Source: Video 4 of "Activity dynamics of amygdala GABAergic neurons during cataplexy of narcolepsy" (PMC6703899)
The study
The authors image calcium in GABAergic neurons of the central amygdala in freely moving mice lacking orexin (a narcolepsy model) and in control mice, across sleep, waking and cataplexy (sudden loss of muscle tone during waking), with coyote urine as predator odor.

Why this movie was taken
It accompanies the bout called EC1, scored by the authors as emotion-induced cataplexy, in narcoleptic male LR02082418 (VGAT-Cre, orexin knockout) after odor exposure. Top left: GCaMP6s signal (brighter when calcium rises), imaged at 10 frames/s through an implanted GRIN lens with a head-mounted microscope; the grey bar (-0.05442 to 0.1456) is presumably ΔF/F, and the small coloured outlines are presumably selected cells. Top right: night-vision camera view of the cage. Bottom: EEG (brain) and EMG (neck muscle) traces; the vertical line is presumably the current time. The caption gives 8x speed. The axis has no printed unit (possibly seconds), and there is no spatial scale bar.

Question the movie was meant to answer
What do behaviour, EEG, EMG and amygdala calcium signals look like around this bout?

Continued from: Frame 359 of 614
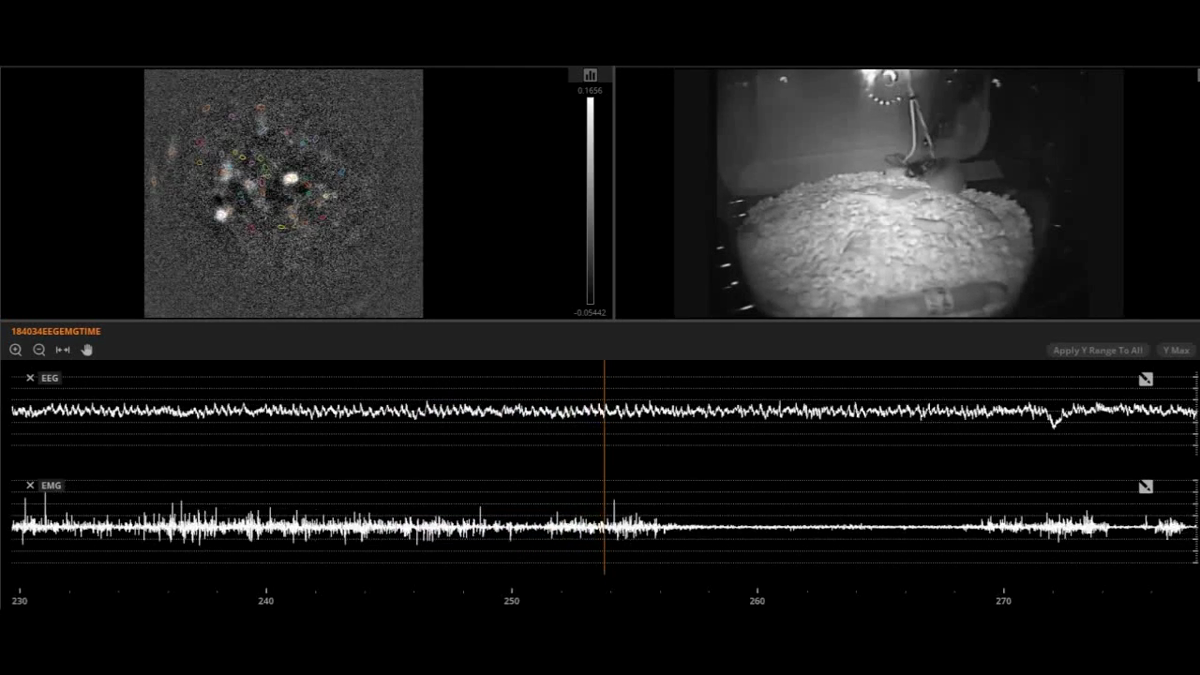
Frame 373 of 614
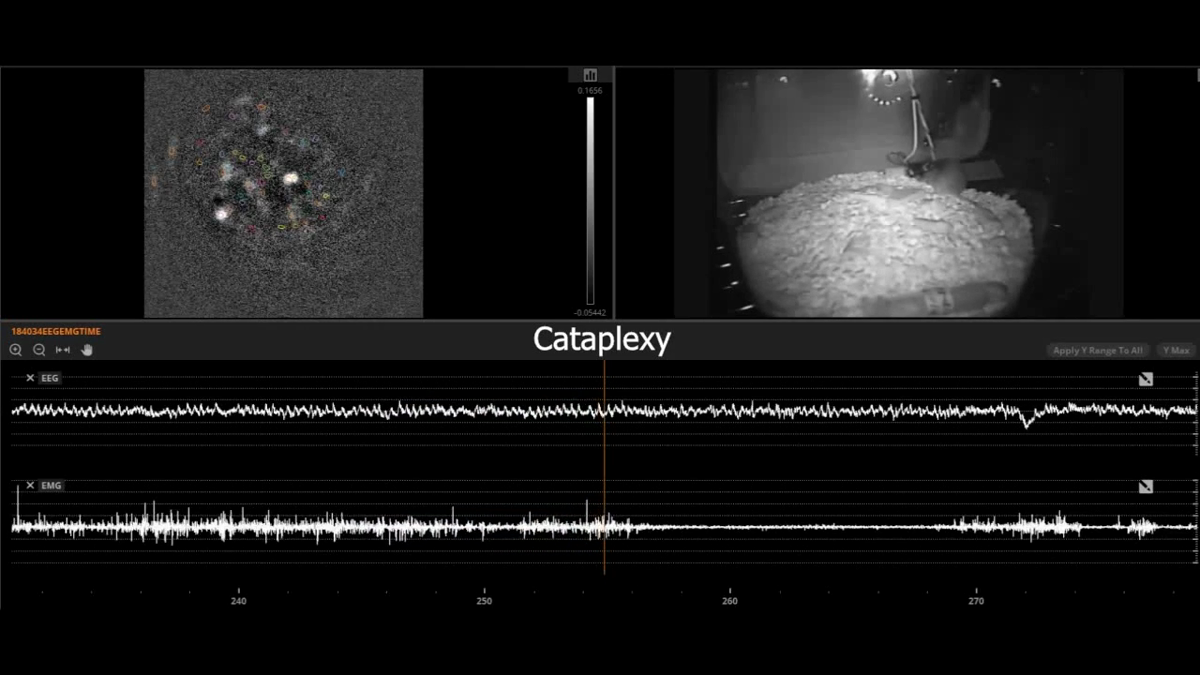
The mouse enters the bout the authors label cataplexy, but its neck muscles have not yet lost tone. The label appears at about 254.0, together with a sharp EMG spike, and at the cursor, near 254.8, the muscles are still firing in a dense burst. The trace ahead then fades over about two axis units. The marked onset may therefore reflect behavioural arrest, a faltering start to atonia, or coarse scoring. The head-mounted cable barely moves, so no collapse is visible. The EEG keeps its low-amplitude rhythm, with no slow waves to suggest NREM sleep.

The amygdala shows no broad surge at this labelled onset. The central neuron stays bright and the neuron at the cluster's lower edge begins to dim, consistent with less firing. One upper cell becomes slightly clearer, with only faint structure around the field edge. Continued central firing is compatible with a role in cataplexy, but it long precedes the bout and so cannot by itself set its timing.

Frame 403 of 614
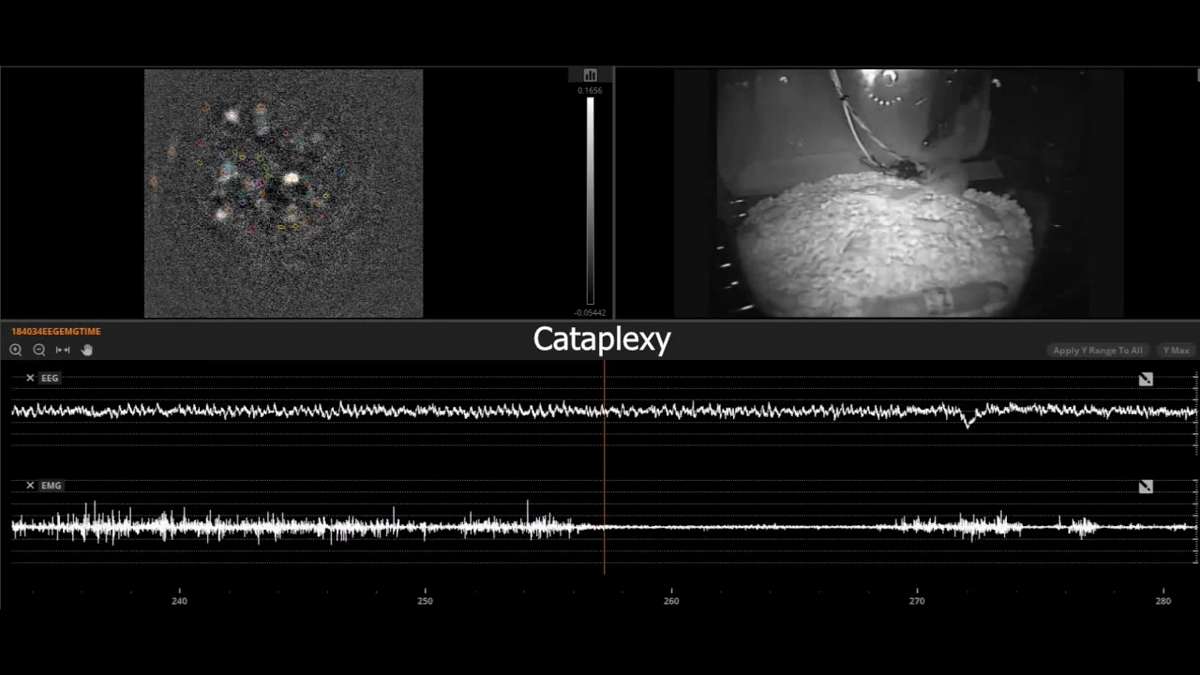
The mouse now loses neck-muscle tone, so the labelled cataplexy reaches its physiological core. Dense EMG bursts weaken from about 255, shrink to a small residue near 256, and are close to flat by the cursor, about 257.2. The cable swings over at about 255.7 as the bursts die away and then settles in a tilted position, which fits the head sagging or settling, though the body is too obscured to confirm a collapse. The EEG stays low in amplitude and rhythmic, so NREM sleep is unlikely; probably brainstem and spinal inhibition is silencing motoneurons, as in REM sleep.

An amygdala neuron near the upper edge of the field brightens around 255.8, as tone falls, and stays bright as EMG flattens, with a few dimmer neighbours. Its onset coincides with the cable swing, so brain displacement may contribute, but its persistence as muscle drive fades favours firing. The same cell was moderately active around 240 to 242, during strong EMG, so it is not tied to atonia alone. The neuron at the cluster's lower edge dims, while the central neuron stays bright. This is a selective change in the ensemble, and it coincides with the loss of tone without clearly preceding it.

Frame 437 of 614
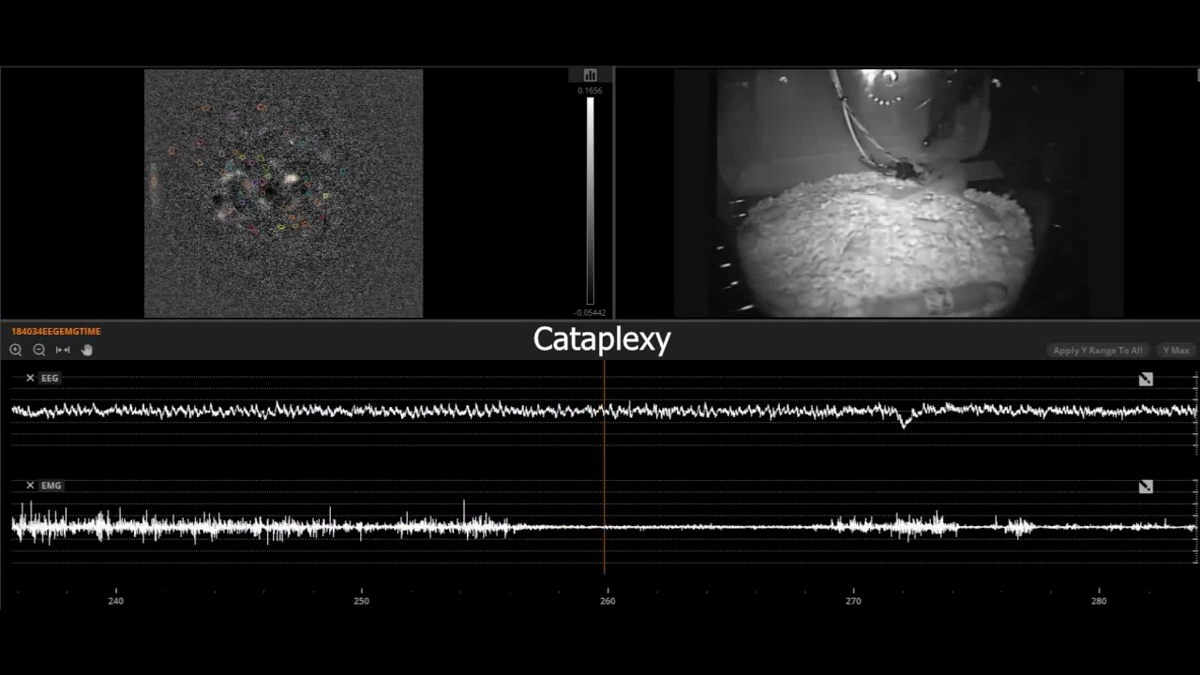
The mouse remains in atonia while its amygdala activity declines. Neck EMG loses its last residue by about 257.5 and is then almost flat to 260, and the cable settles only slightly before holding still. The EEG stays low in amplitude and regular, which fits cataplexy better than NREM sleep, but its displayed rhythm slows from about 3.3–3.7 cycles per axis unit, while the muscles were active, to below 3. A similarly slow rhythm accompanied the quiet stretch near 222–229, so it may follow immobility as much as cataplexy. In orexin-null mice, cataplexy EEG is theta-rich like REM sleep, with a peak about 1 Hz lower [PMC10018081]. Sustained motoneuron inhibition is probably maintaining the paralysis.

The upper-edge neuron that brightened as tone fell fades by about 259, and the neuron at the cluster's lower edge dims over the same period. This gradual loss fits calcium clearing after firing falls. A small cell beyond the central neuron brightens near 258, then fades. Even the central neuron, bright since the first frame, shrinks and dims by the cursor. The fading spans separate cells while the head is still, so falling activity explains it better than displacement. Atonia therefore outlasts the activity seen at its onset, so these cells may help start the bout but need not keep firing strongly to sustain it.

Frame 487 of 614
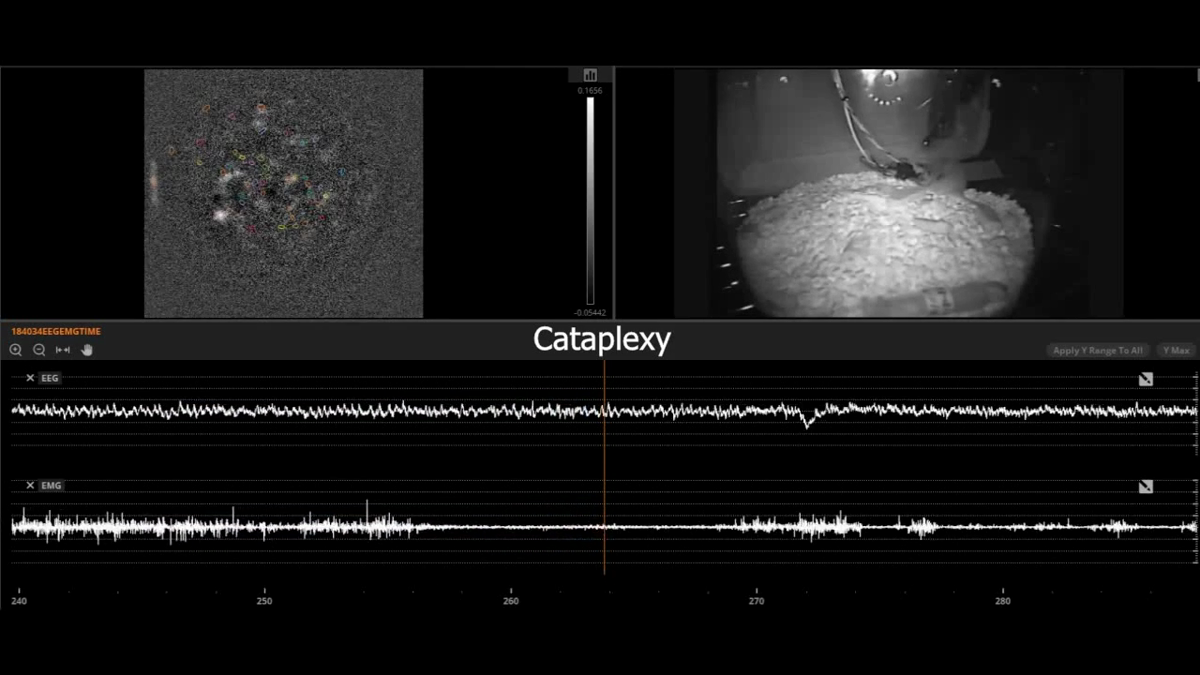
The mouse stays paralysed from about 260 to 263.8, while its amygdala first quiets further and then begins to reactivate. Neck EMG remains almost flat, apart from a tiny ripple that starts near 263. The cable and microscope hardly move. The EEG keeps its slower, low-amplitude rhythm without large slow waves, so motoneuron inhibition probably continues without a shift into NREM sleep.

The central neuron fades progressively until it is barely brighter than its neighbours by about 262.8, consistent with its long firing episode pausing or ending. Atonia thus persists without strong activity in this cell. Then, near 263.6, the neuron at the cluster's lower edge brightens sharply, and more faintly a cell in the upper midline and the small cell beyond the central neuron. The upper-edge cell that was active as tone fell stays dim, so this is not a repeat of the onset pattern. With no clear head movement so far, renewed firing is the likelier explanation, though the EMG ripple hints at a faint twitch. These cells can therefore be active during paralysis without marked neck-muscle drive; whether they help sustain it or reflect internal arousal is unresolved.

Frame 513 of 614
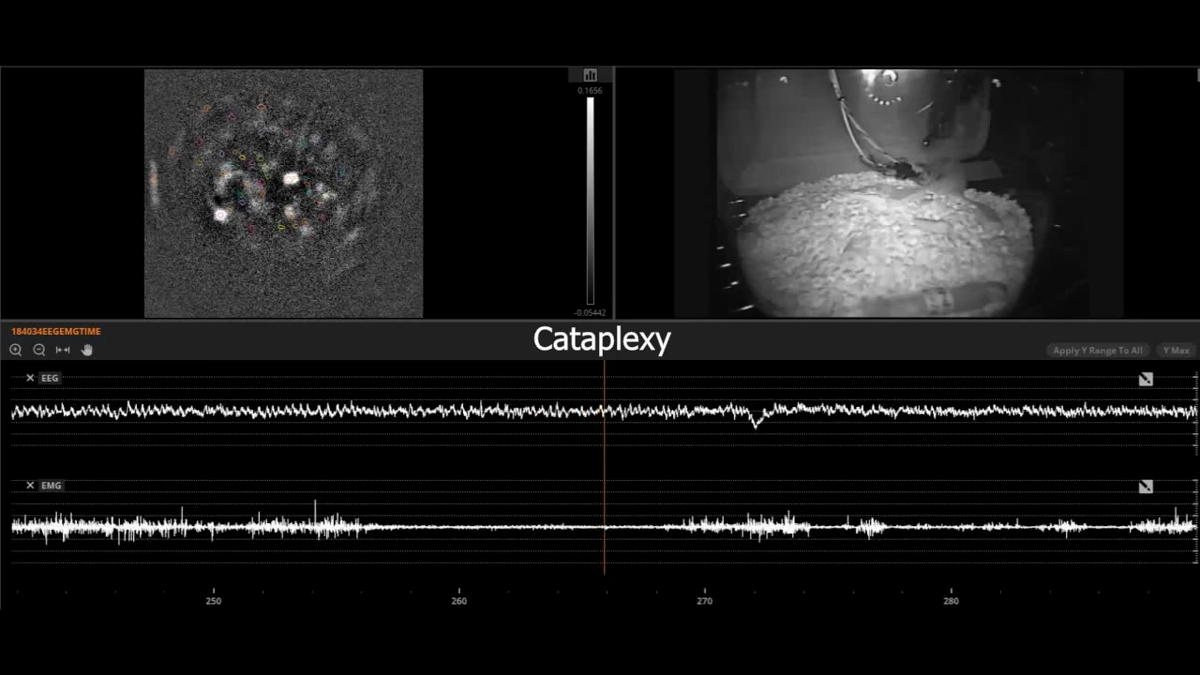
The mouse remains paralysed, but its amygdala moves from quiet to strong, multicellular activity together with a very small movement. EMG is almost flat from about 263.8 to 265.8: the faint ripple that began near 263 ends by about 264.5. The EEG shows no large slow waves, so atonia continues without signs of NREM sleep. Near 264.2 the microscope and cable shift abruptly by a small step and stay there, far less than in the waking head movements, so a twitch, a deeper breath or slight slumping is likely.

In the next calcium image, near 264.5, the central neuron returns to the top of the display range, a cell just below it brightens strongly, several others brighten more faintly, and the neuron at the cluster's lower edge, already rising, stays bright. The central neuron's firing had therefore probably paused, not ended. The lower cell then dims by 265.8, fitting calcium clearance, while the central neuron stays bright. Arcs and a thin line cross the field with this onset, so brain displacement probably adds to the apparent breadth; the compact, lasting signals still favour firing.

EMG ahead recovers only near 268, so this reactivation could accompany a brief partial arousal, support for atonia or an early step towards recovery; its timing cannot decide.

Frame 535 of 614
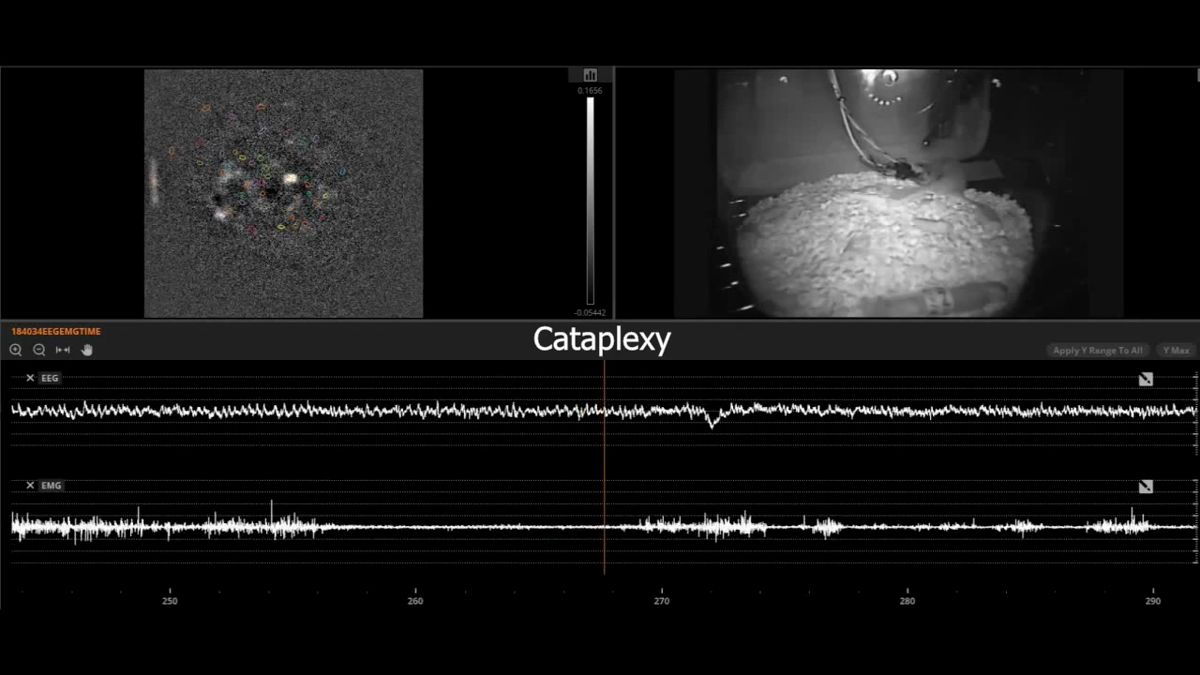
The mouse stays in atonia to the very end of the flat stretch, while the amygdala's reactivation subsides before tone returns. From about 265.9 to 267.7 the neck EMG remains nearly silent, the cable is still and the EEG shows no slow waves, so motoneuron inhibition is probably still in force.

The neuron at the cluster's lower edge fades progressively from near saturation to moderate brightness, and the cells below the central neuron dim too, as expected when firing falls and calcium clears. The central neuron shrinks slightly but stays bright. The arcs across the field weaken sooner, by about 266.2, so relaxing brain displacement explains part of the early narrowing, but less of the slower fading in the lower-edge cell.

The multicellular episode thus rises and largely falls within paralysis, without immediately restoring tone. EMG ahead thickens from about 268, so a delayed role in recovery remains possible, as does internal arousal unrelated to it.

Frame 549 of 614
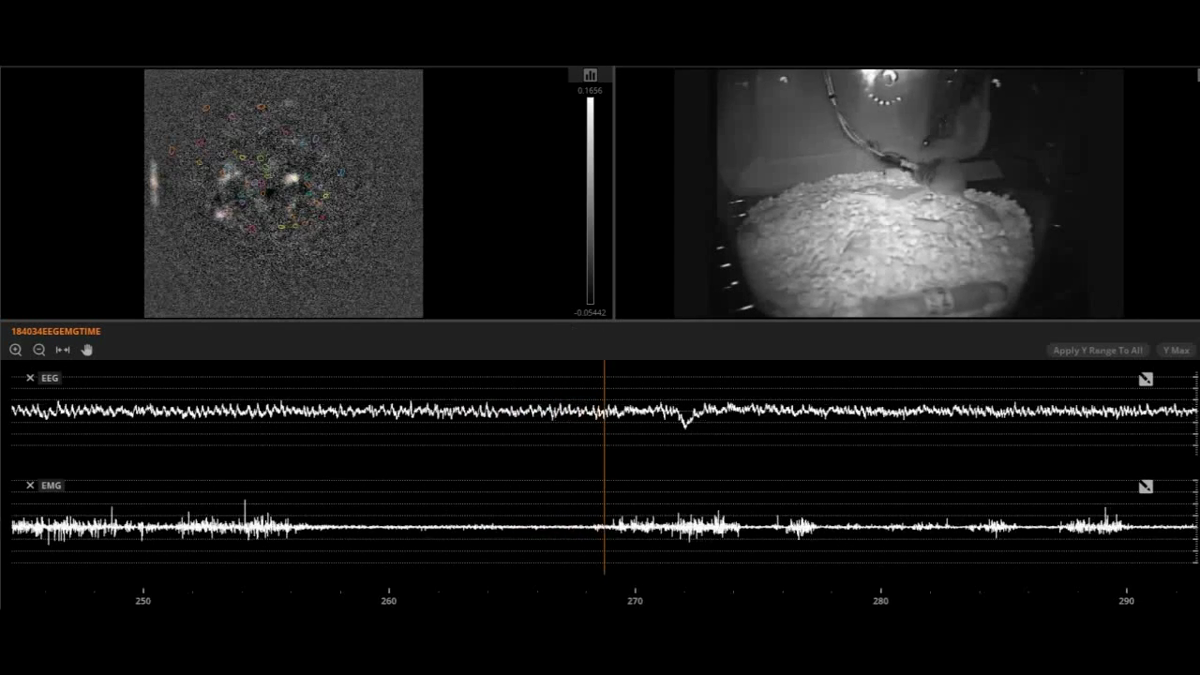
The mouse leaves cataplexy as motoneuron inhibition probably lifts. At about 268 three things come together: the authors' label ends, the cable and microscope swing, and the first small neck-muscle activity rises from the floor, with denser bursts still just ahead of the cursor at about 268.6. The cable's lower end shifts and a rounded shape, probably the head, becomes clearer beneath it, so the animal is likely lifting or turning its head. The movement is large compared with the faint EMG; other muscles or imperfect synchronisation could explain that. The EEG shows no slow waves here, so recovery begins as a return of motor output without an obvious cortical change.

The amygdala shows no new surge as tone returns. The neuron at the cluster's lower edge, already much dimmer, levels off at moderate brightness, and the central neuron shrinks and dims, consistent with falling firing, although head movement could shift the focal plane. This weakens the idea that strong amygdala firing at this moment restores tone, but leaves open a delayed effect of the earlier reactivation, or release as that activity declined.

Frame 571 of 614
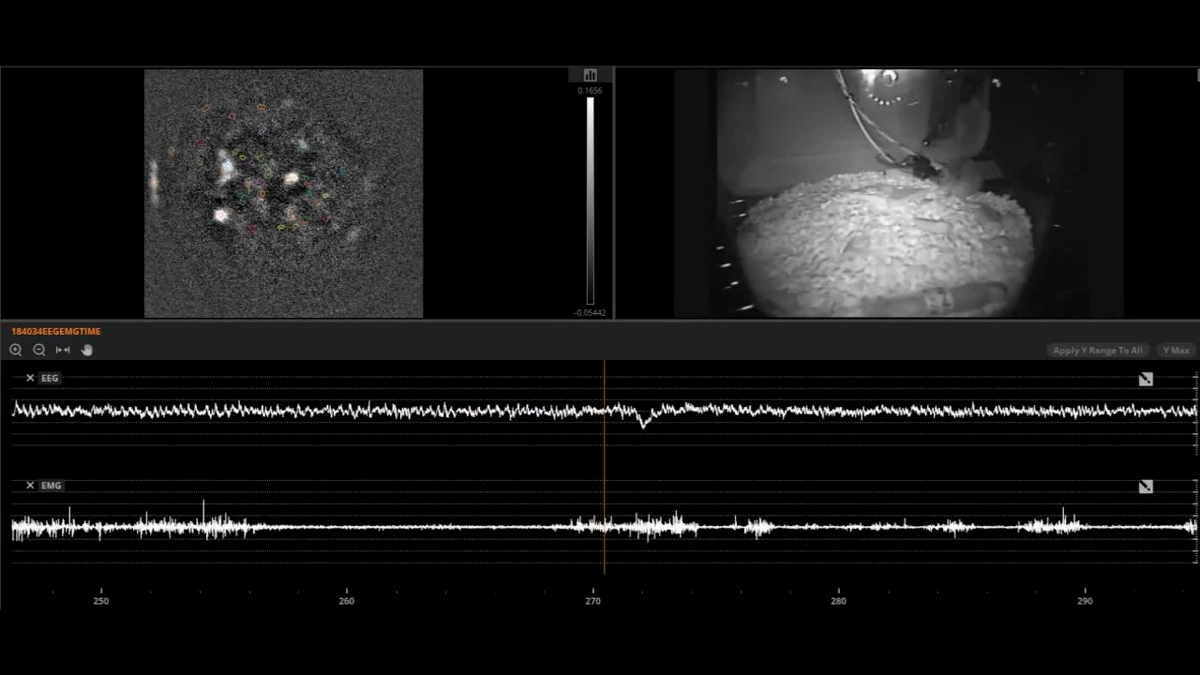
The mouse consolidates its recovery from cataplexy, and amygdala neurons become active again as muscle tone returns. Neck EMG grows into repeated, modest bursts from about 269, and near 270 the head-mounted cable shifts and the microscope end becomes clearer above the bedding, so the animal is probably raising or turning its head. Motoneuron inhibition has presumably lifted enough for voluntary or postural drive. The EEG shows no slow waves, but its regular rhythm weakens to about half the size it had during atonia, so the brain state changes along with motor output.

The neuron at the cluster's lower edge, which had dimmed, brightens again by about 269.2, with the first EMG bursts, and nears saturation by 270. A neuron in the upper part of that cluster strengthens over the same period and is brightest near 270, when the central neuron also regains brightness. This order favours a response to renewed movement or arousal over a trigger for recovery, although calcium reports firing with a lag. Faint peripheral signals develop too, so brain displacement probably contributes, but the lower-edge cell brightens before the cable shift near 270, favouring real firing there.

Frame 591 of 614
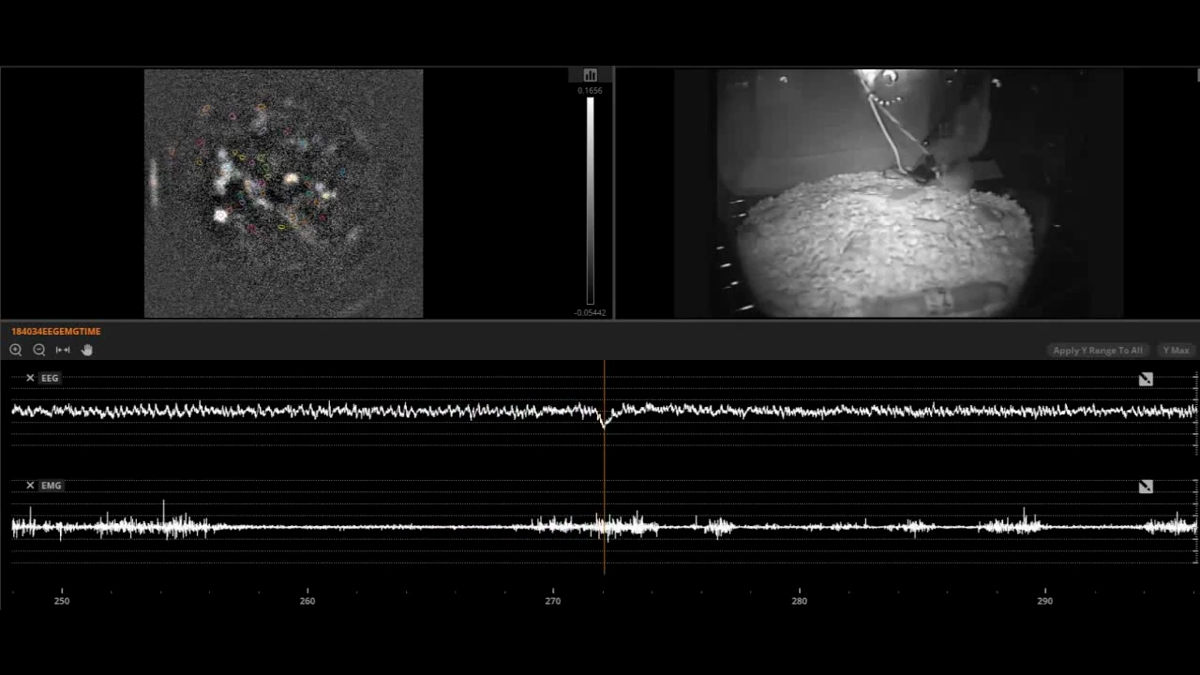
The mouse moves from tentative recovery to vigorous movement, with more of its amygdala ensemble engaged. Neck EMG stays modest until about 271.5, then thickens into the strongest burst since tone returned, while the cable swings upright and partly back, consistent with the head being lifted or turned. The single slow EEG deflection at 272 coincides with that burst, so it is more likely a movement artefact than a cortical slow wave; the trace right after it is low in amplitude and less regular than before, without a run of slow waves.

The lower-edge neuron and the central neuron stay bright, so their firing probably continues. A small cell beyond the central neuron strengthens from about 270.8 to 271.6, as the cable swings and before or just as the dense burst begins, which suggests activity linked to orienting, arousal or early movement. In the image shown from 271.6 a diagonal streak crosses between the cluster and the central neuron and the upper cluster signal elongates. These come with the strongest movement, so brain displacement probably accounts for much of the late broadening.

